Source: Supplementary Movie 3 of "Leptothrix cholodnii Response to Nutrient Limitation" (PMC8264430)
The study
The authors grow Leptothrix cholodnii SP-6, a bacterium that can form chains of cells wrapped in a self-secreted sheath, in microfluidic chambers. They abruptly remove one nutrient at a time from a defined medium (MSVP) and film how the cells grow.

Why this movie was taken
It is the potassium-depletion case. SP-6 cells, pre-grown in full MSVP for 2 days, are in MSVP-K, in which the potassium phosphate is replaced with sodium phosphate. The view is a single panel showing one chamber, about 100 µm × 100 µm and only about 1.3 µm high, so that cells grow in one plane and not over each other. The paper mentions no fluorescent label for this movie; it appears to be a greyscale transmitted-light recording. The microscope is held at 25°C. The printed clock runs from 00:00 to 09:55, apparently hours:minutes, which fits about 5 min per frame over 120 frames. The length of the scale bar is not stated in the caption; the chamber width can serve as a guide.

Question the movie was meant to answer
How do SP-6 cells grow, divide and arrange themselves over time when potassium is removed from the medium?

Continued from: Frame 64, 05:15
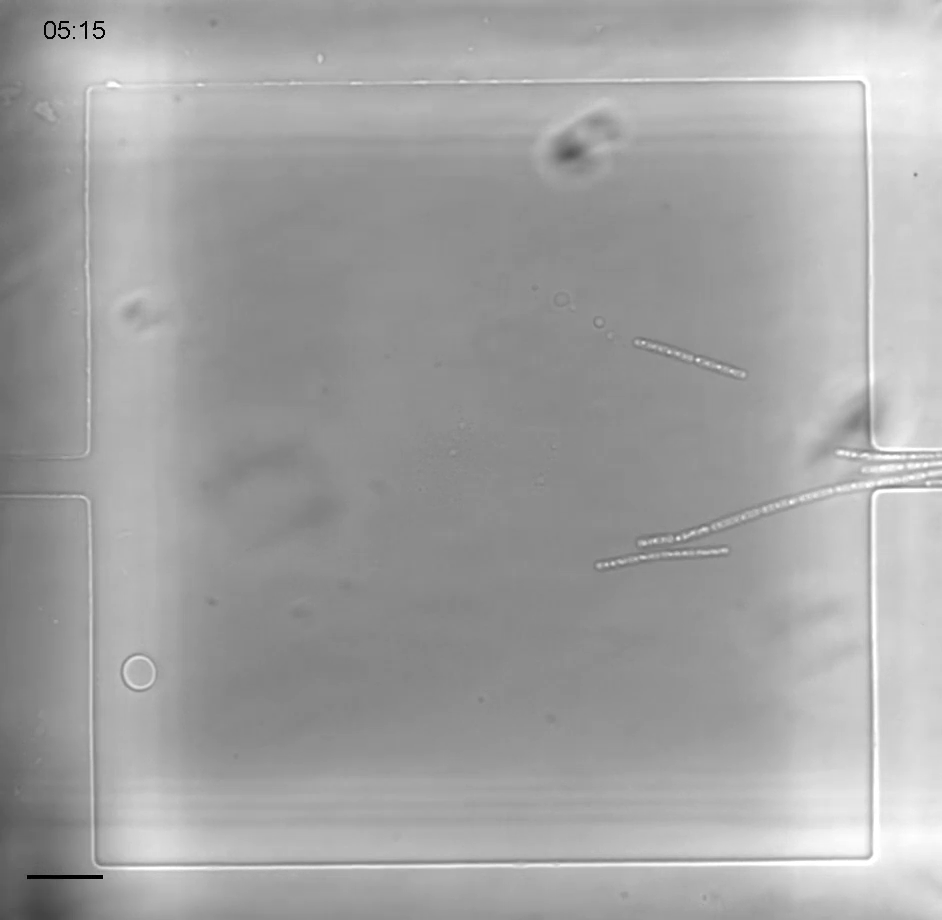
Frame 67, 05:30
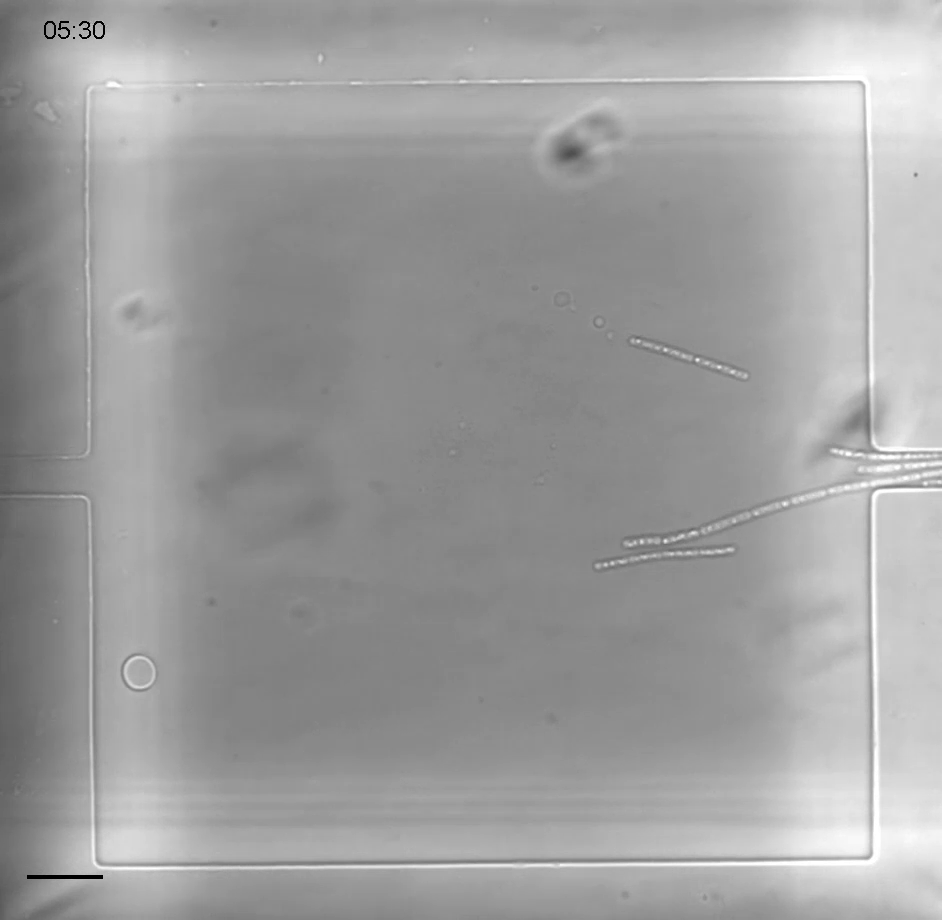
The SP-6 cells are still elongating in one piece, but both rods grow more slowly over these 15 minutes. The resident goes from about 17.5 to 18.5 µm and the immigrant from about 15.2 to 16 µm, roughly 5–6% each, where a 110-minute doubling time predicts about 10%. Limiting potassium is one possible reason, but so brief and simultaneous a dip could equally come from a shared disturbance, such as a temperature change.

Extension is uneven in the resident, which gains mostly at its channel-facing pole, while the immigrant gains a little at both. A local grip or drag on the resident would explain this better than flow carrying both rods alike.

The leading filament slides about 2 µm further alongside the resident, less than its 30 µm in the chamber should add, so friction or slower growth may be holding it back. Its bend travels with the tip, which favours a flexible joint between cells over bending at a fixed obstacle.

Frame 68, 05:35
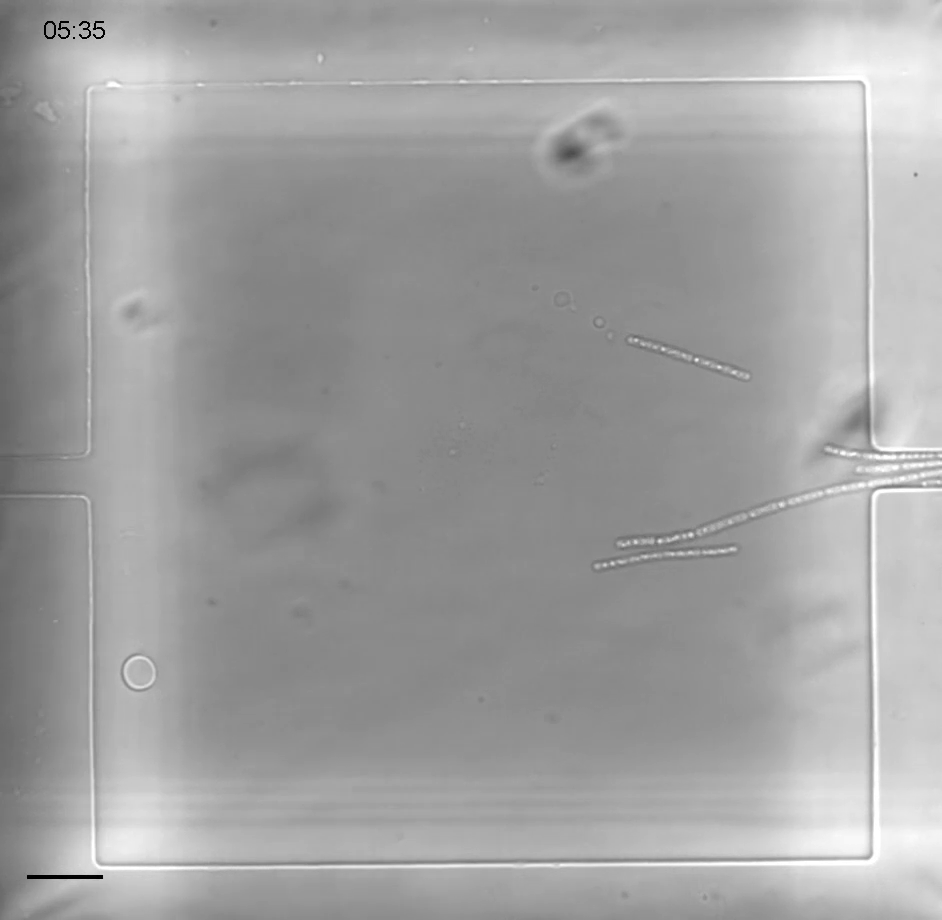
The SP-6 cells are still elongating at close to their earlier rate, which suggests the slowing at 05:30 is passing. The resident and the immigrant each gain roughly 0.4–0.6 µm, about 3%, as a 110-minute doubling time predicts, though five minutes remains near the measurement limit. Potassium removal has therefore not visibly limited growth, and neither rod separates.

The leading filament's tip slides about 0.9 µm further beside the resident, which growth of its 30 µm inside the chamber could supply alone. Its bend again moves with the tip, and a second slight angle lies about 5 µm behind it. The bend falls at a narrow break between rows of granules, which suggests stiff cells, or short groups of cells, linked by flexible junctions.

The neighbouring filament along the channel wall advances about 0.8 µm with only some 5 µm inside the chamber, too little to supply that by itself, so growth in the channel is probably pushing it. The filament between them barely moves, again arguing against uniform transport by flow.

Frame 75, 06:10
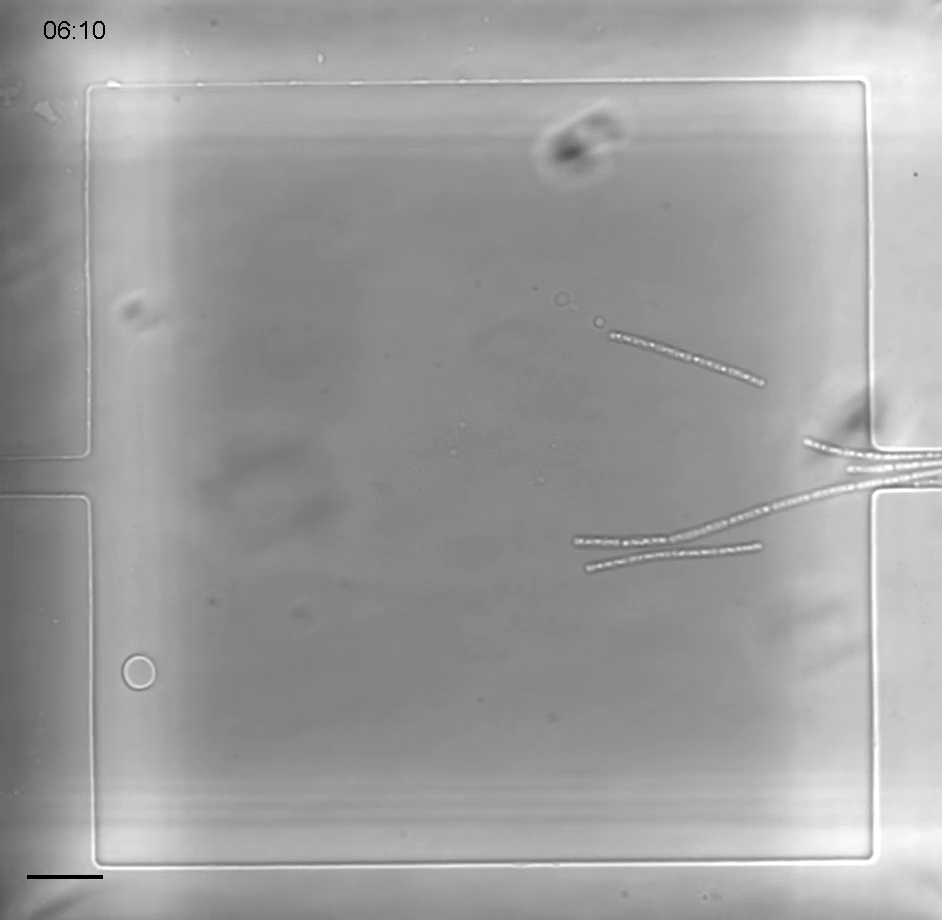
The SP-6 cells keep growing exponentially six hours after potassium removal, so the slow spell around 05:30 was brief. In 35 minutes the resident lengthens from about 19 to 23 µm and the immigrant from about 16.5 to 21 µm, roughly 23–27%, as a doubling time near 110 minutes predicts. Trace potassium or efficient scavenging could explain this better than internal stores alone, after roughly two and a half doublings. Neither rod separates. In the resident, lasting breaks between rows of granules now lie close to one quarter, one half and three quarters of its length, as two rounds of even division with joined daughters would leave; each unit is about 6 µm long.

The resident extends mostly toward the channel, but the immigrant extends almost evenly at both poles.

The leading filament's tip advances about 5.5 µm. The stretch beyond its bend grows from about 10 to 12 µm, nearly matching the free rods, while the bend itself moves about 3 µm. Its cells therefore probably elongate normally, but the longer stretch behind contributes less forward movement than expected, perhaps because drag directs some growth back into the channel. The filament along the channel wall advances nearly 3 µm, again probably pushed from behind.

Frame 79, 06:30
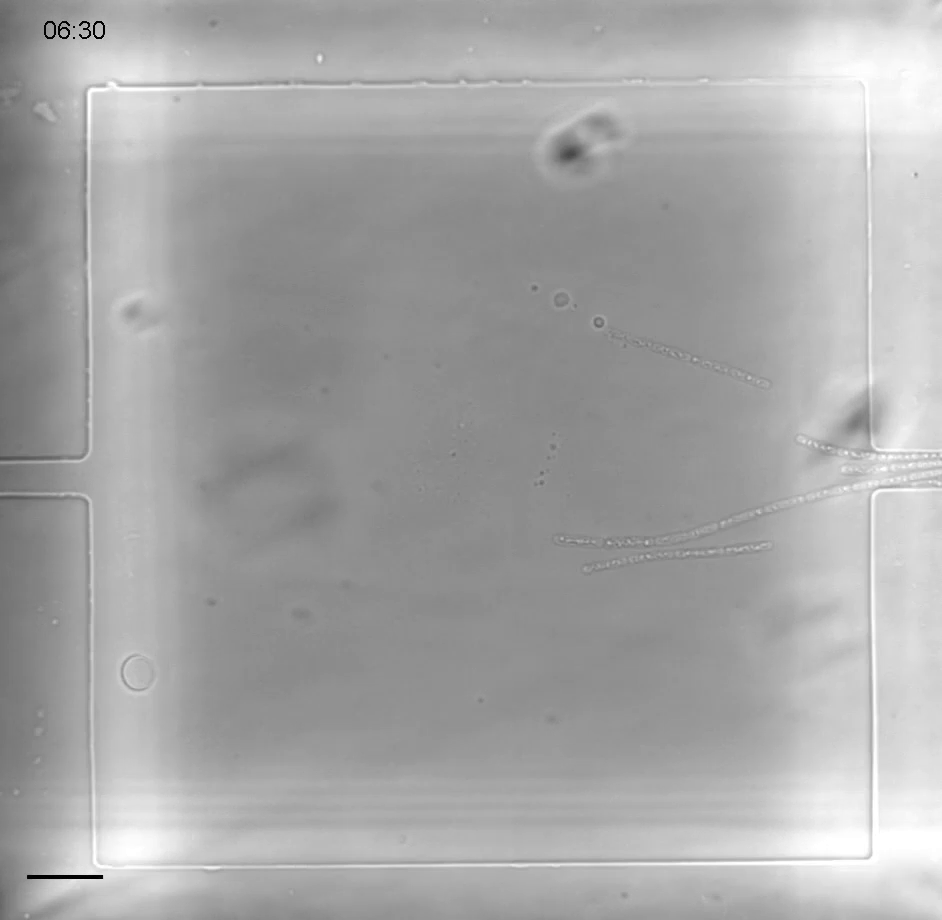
The cells are still elongating, but probably more slowly than over the previous half hour. Between 06:10 and 06:25, when focus is similar, the resident gains about 1.3 µm on 22.5 µm and the immigrant about 1.2 µm on 20.5 µm. Each gains roughly 6%, where a 110-minute doubling time predicts about 10%. The leading filament's tip slides about 2.5 µm in 20 minutes and the filament along the channel wall about 1 µm, both also a little slower than before.

Because free rods and filaments slow together, a shared cause such as tightening potassium supply is plausible: weaker turgor or protein synthesis would slow elongation. However, a similar hint at 05:30 did not last, so this needs confirmation.

The paleness of all cells at 06:30 is defocus, since the droplet's rim fades too; it shows no lysis. Both rods remain whole. The resident still extends mainly toward the channel, and the immigrant now seems to as well, perhaps because its other pole has almost reached a small round body that could impede it.

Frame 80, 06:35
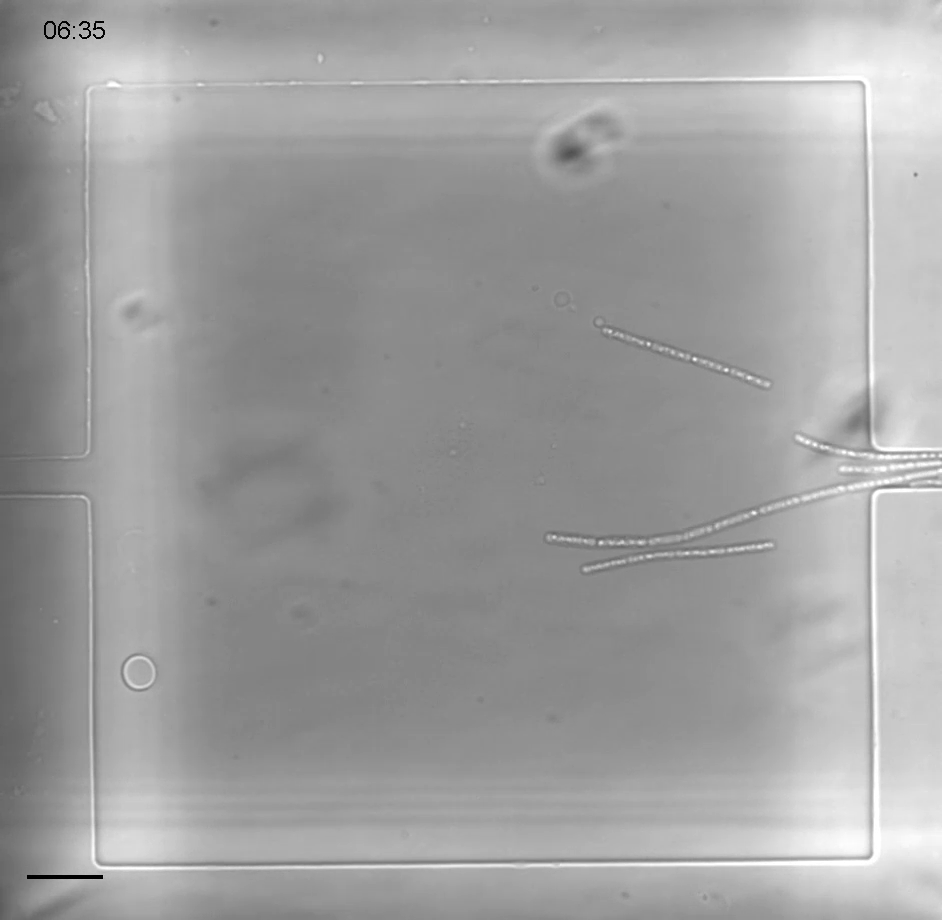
The SP-6 cells are intact and still elongating, but the slower growth suggested at 06:30 now looks more credible. Focus has returned, and granules and edges are sharp again in every filament, confirming that the paleness was not lysis. The resident is now about 24.5 µm long and the immigrant about 22.5 µm. Since 06:10 each has gained roughly 10% in 25 minutes, where a 110-minute doubling time predicts about 17%. Potassium dilution could be starting to restrain elongation, although blurred poles make the last five minutes alone unreliable.

The leading filament's tip slides about 1 µm further beside the resident, while its two neighbours advance less than 0.5 µm, so this filament shows no comparable slowing.

The immigrant's far pole now nearly touches the small round body, which stays put. The rod remains straight, so any contact is not yet buckling it. Neither rod separates.

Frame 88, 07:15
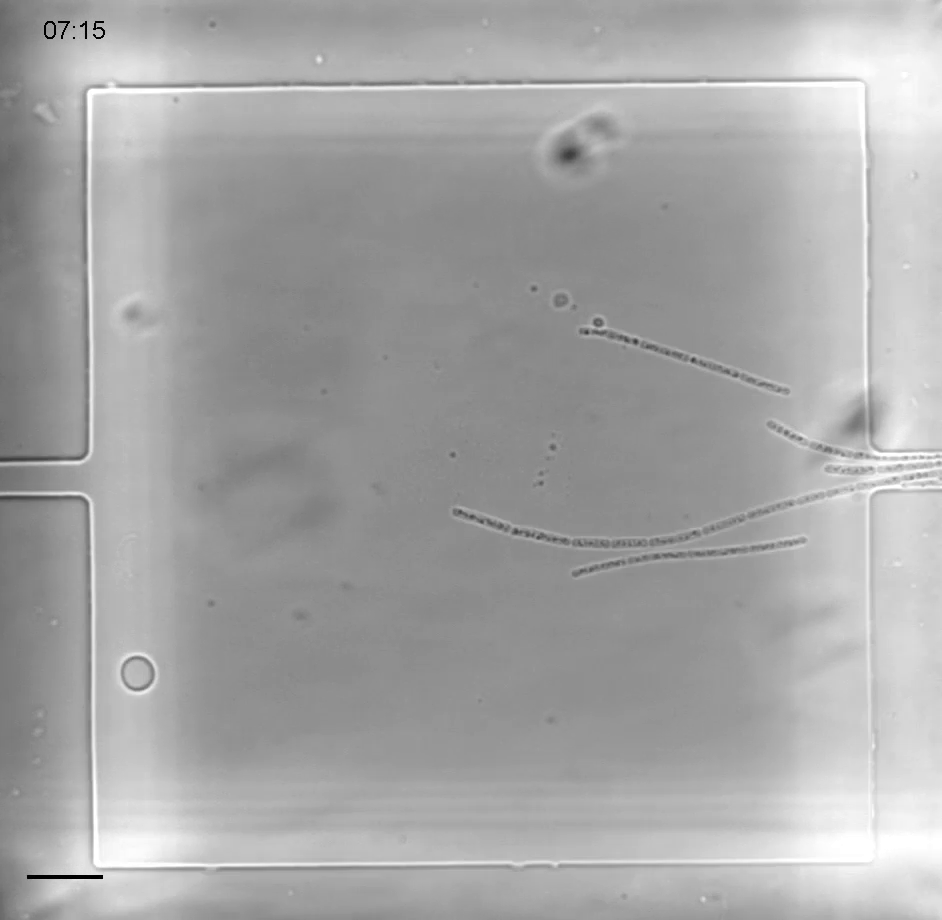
The SP-6 cells recover a normal pace more than seven hours after potassium removal. Over 40 minutes the resident lengthens from about 25 to 31 µm and the immigrant from about 23 to 28.5 µm, and between 06:45 and 07:10 both grow as if doubling in about 120 minutes. The slowing at 06:30–06:35 was therefore temporary. Progressive dilution of potassium should not reverse in this way, although restored uptake is possible.

The focus at this moment shows the chains' divisions more clearly than before. Pale breaks cut the resident and the immigrant near one quarter, one half and three quarters of their length, into units of about 7 µm, and weaker breaks lie within some of these. That fits repeated even divisions with daughters left joined. The leading filament is segmented in the same way. The reversed contrast of cells, walls and droplet is a focus jump, not lysis.

The immigrant grows past the small round body instead of being blocked. The body stays put while the pole slides beside it, and the last 3 µm or so bends slightly, showing flexibility. Both its poles advance similarly; the resident still extends mainly toward the channel. The leading filament's tip advances about 12 µm and veers away from the resident, so no lasting adhesion holds the tip alongside. Growth inside the chamber could supply most of that advance.

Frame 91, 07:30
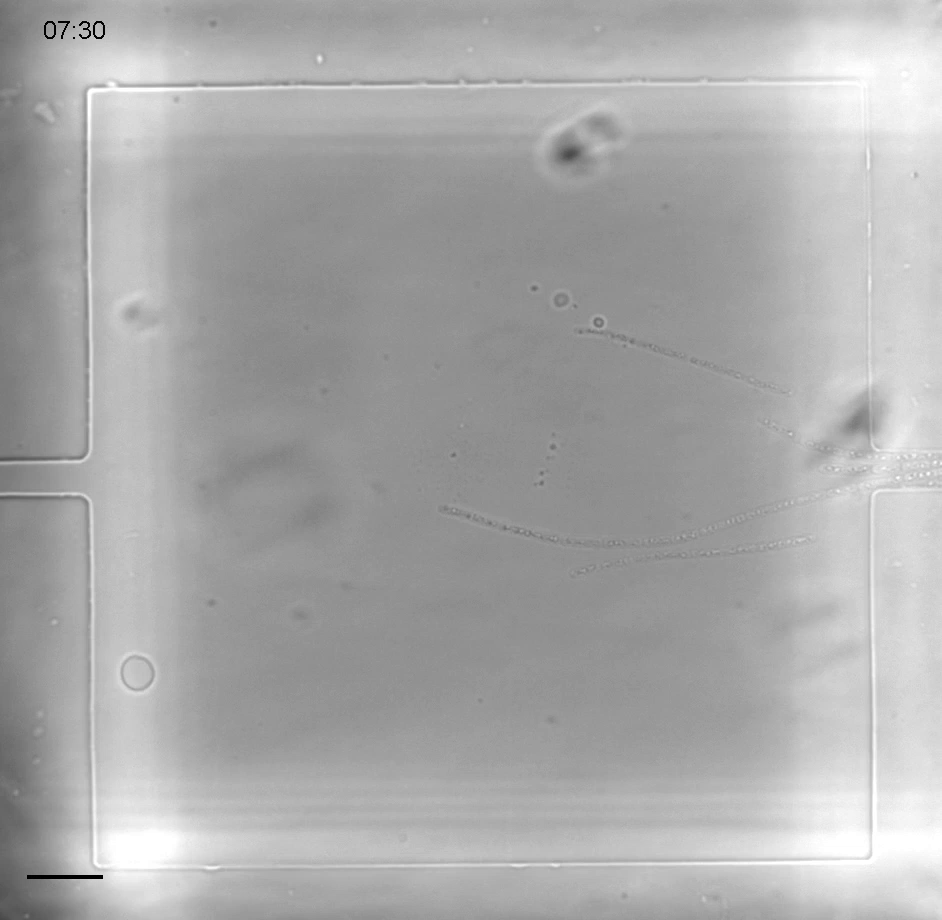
The cells are still elongating, but both rods have slowed again. In 15 minutes each extends by roughly 1 to 1.7 µm, to nearly 32 µm for the resident and 29 to 30 µm for the immigrant. These 4–6% gains compare with about 8% predicted by a 130-minute doubling time. Faint poles add uncertainty, but measurements at 07:25, when contrast is strong, agree.

The leading filament's tip also slows, advancing about 2 µm where the previous pace would give over 4 µm. Drag on its more than 50 µm in the chamber could explain that alone, but not slower free rods. Dilution of internal potassium is a possible shared cause, limiting turgor or ribosome function. However, this spell, like the one at 06:30, sets in together with unsettled focus, so a disturbance such as a temperature change could plausibly slow the cells and shift the focus at once.

All chains stay whole, and the resident again extends mostly toward the channel. Cells and droplet rim pale, recover and pale again together, so this is focus and not lysis.

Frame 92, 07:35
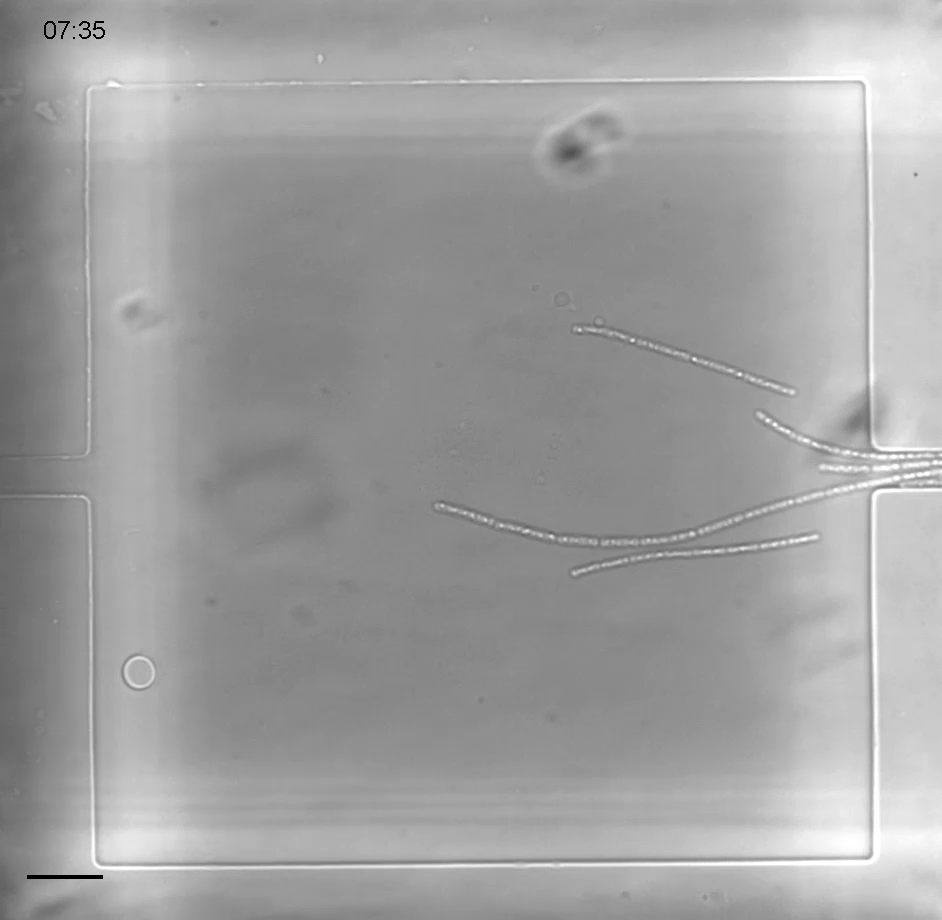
The chains are still elongating, and with focus restored the slow spell can be measured more safely. The resident reaches about 32.5 µm and the immigrant about 30 µm. Since 07:10, the last time they were equally sharp, each has gained only about 8% in 25 minutes, where the pace just before it predicts about 15%. The slowing is therefore real and shared, and not only an effect of faint poles. Scarce potassium could cause it, but so could whatever disturbed the focus, and growth has not stopped.

Every chain is whole and full of granules, so the earlier paleness again was not lysis. There is no shrinkage or collapse to suggest that turgor has failed. In the filament lying in the middle of the channel mouth, narrow breaks between rows of granules mark its cell junctions.

The leading filament's tip advances about 0.8 µm, less than its nearly 60 µm inside the chamber should add, so drag probably still diverts some growth backward. The filament along the channel wall advances about 1 µm with only some 15 µm inside, more than that length should supply. Cells in the channel are therefore probably still growing and pushing it.

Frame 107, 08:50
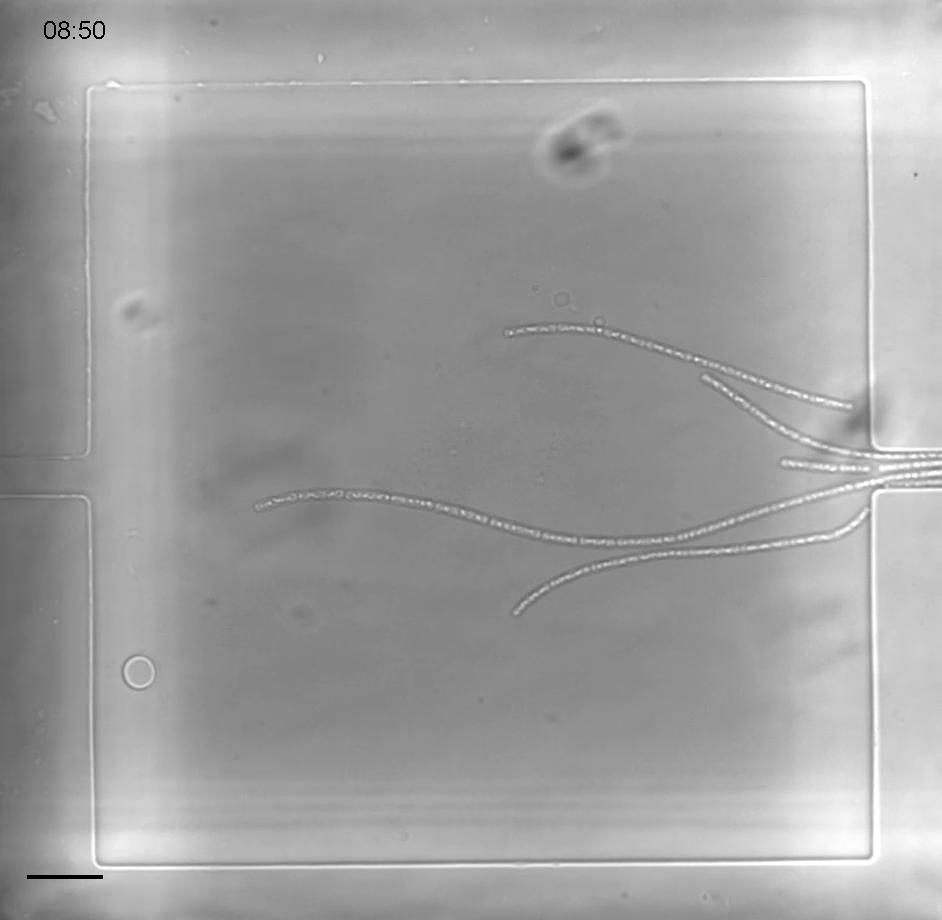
The free SP-6 chains return to steady growth without supplied potassium, so the slow spell around 07:30 passed. In 75 minutes the resident lengthens from about 32.5 to 49 µm and the immigrant from 30 to 47 µm, doubling times of roughly 120–130 minutes. The resident is now about 13 times its starting length, so stored potassium alone is an unlikely supply. Trace potassium taken up by scavenging, or cells tolerating a lower internal level, is more plausible. Breaks between rows of granules now lie near every eighth of the resident's length and keep those relative positions, as a third round of division and equal growth all along the chain would produce.

The wall redirects the resident's growth. Its channel-facing pole meets the wall around 08:20, then that end bends toward the chamber mouth. Afterward the free pole advances about four times as fast and curves away, as expected if elongation continues all along a flexible chain.

The middle filament behaves differently. From about 07:45 one of its joints at the channel mouth opens, leaving a gap between cell ends of over 1 µm by 08:50. The 10 µm or so ahead of the gap adds only about 1 µm, while the free rods gain half their length. These cells are probably growing poorly and were mostly moved forward by those behind. An unseen sheath may still link the two parts. The leading filament's tip advances about 23 µm, which growth within the chamber could supply.

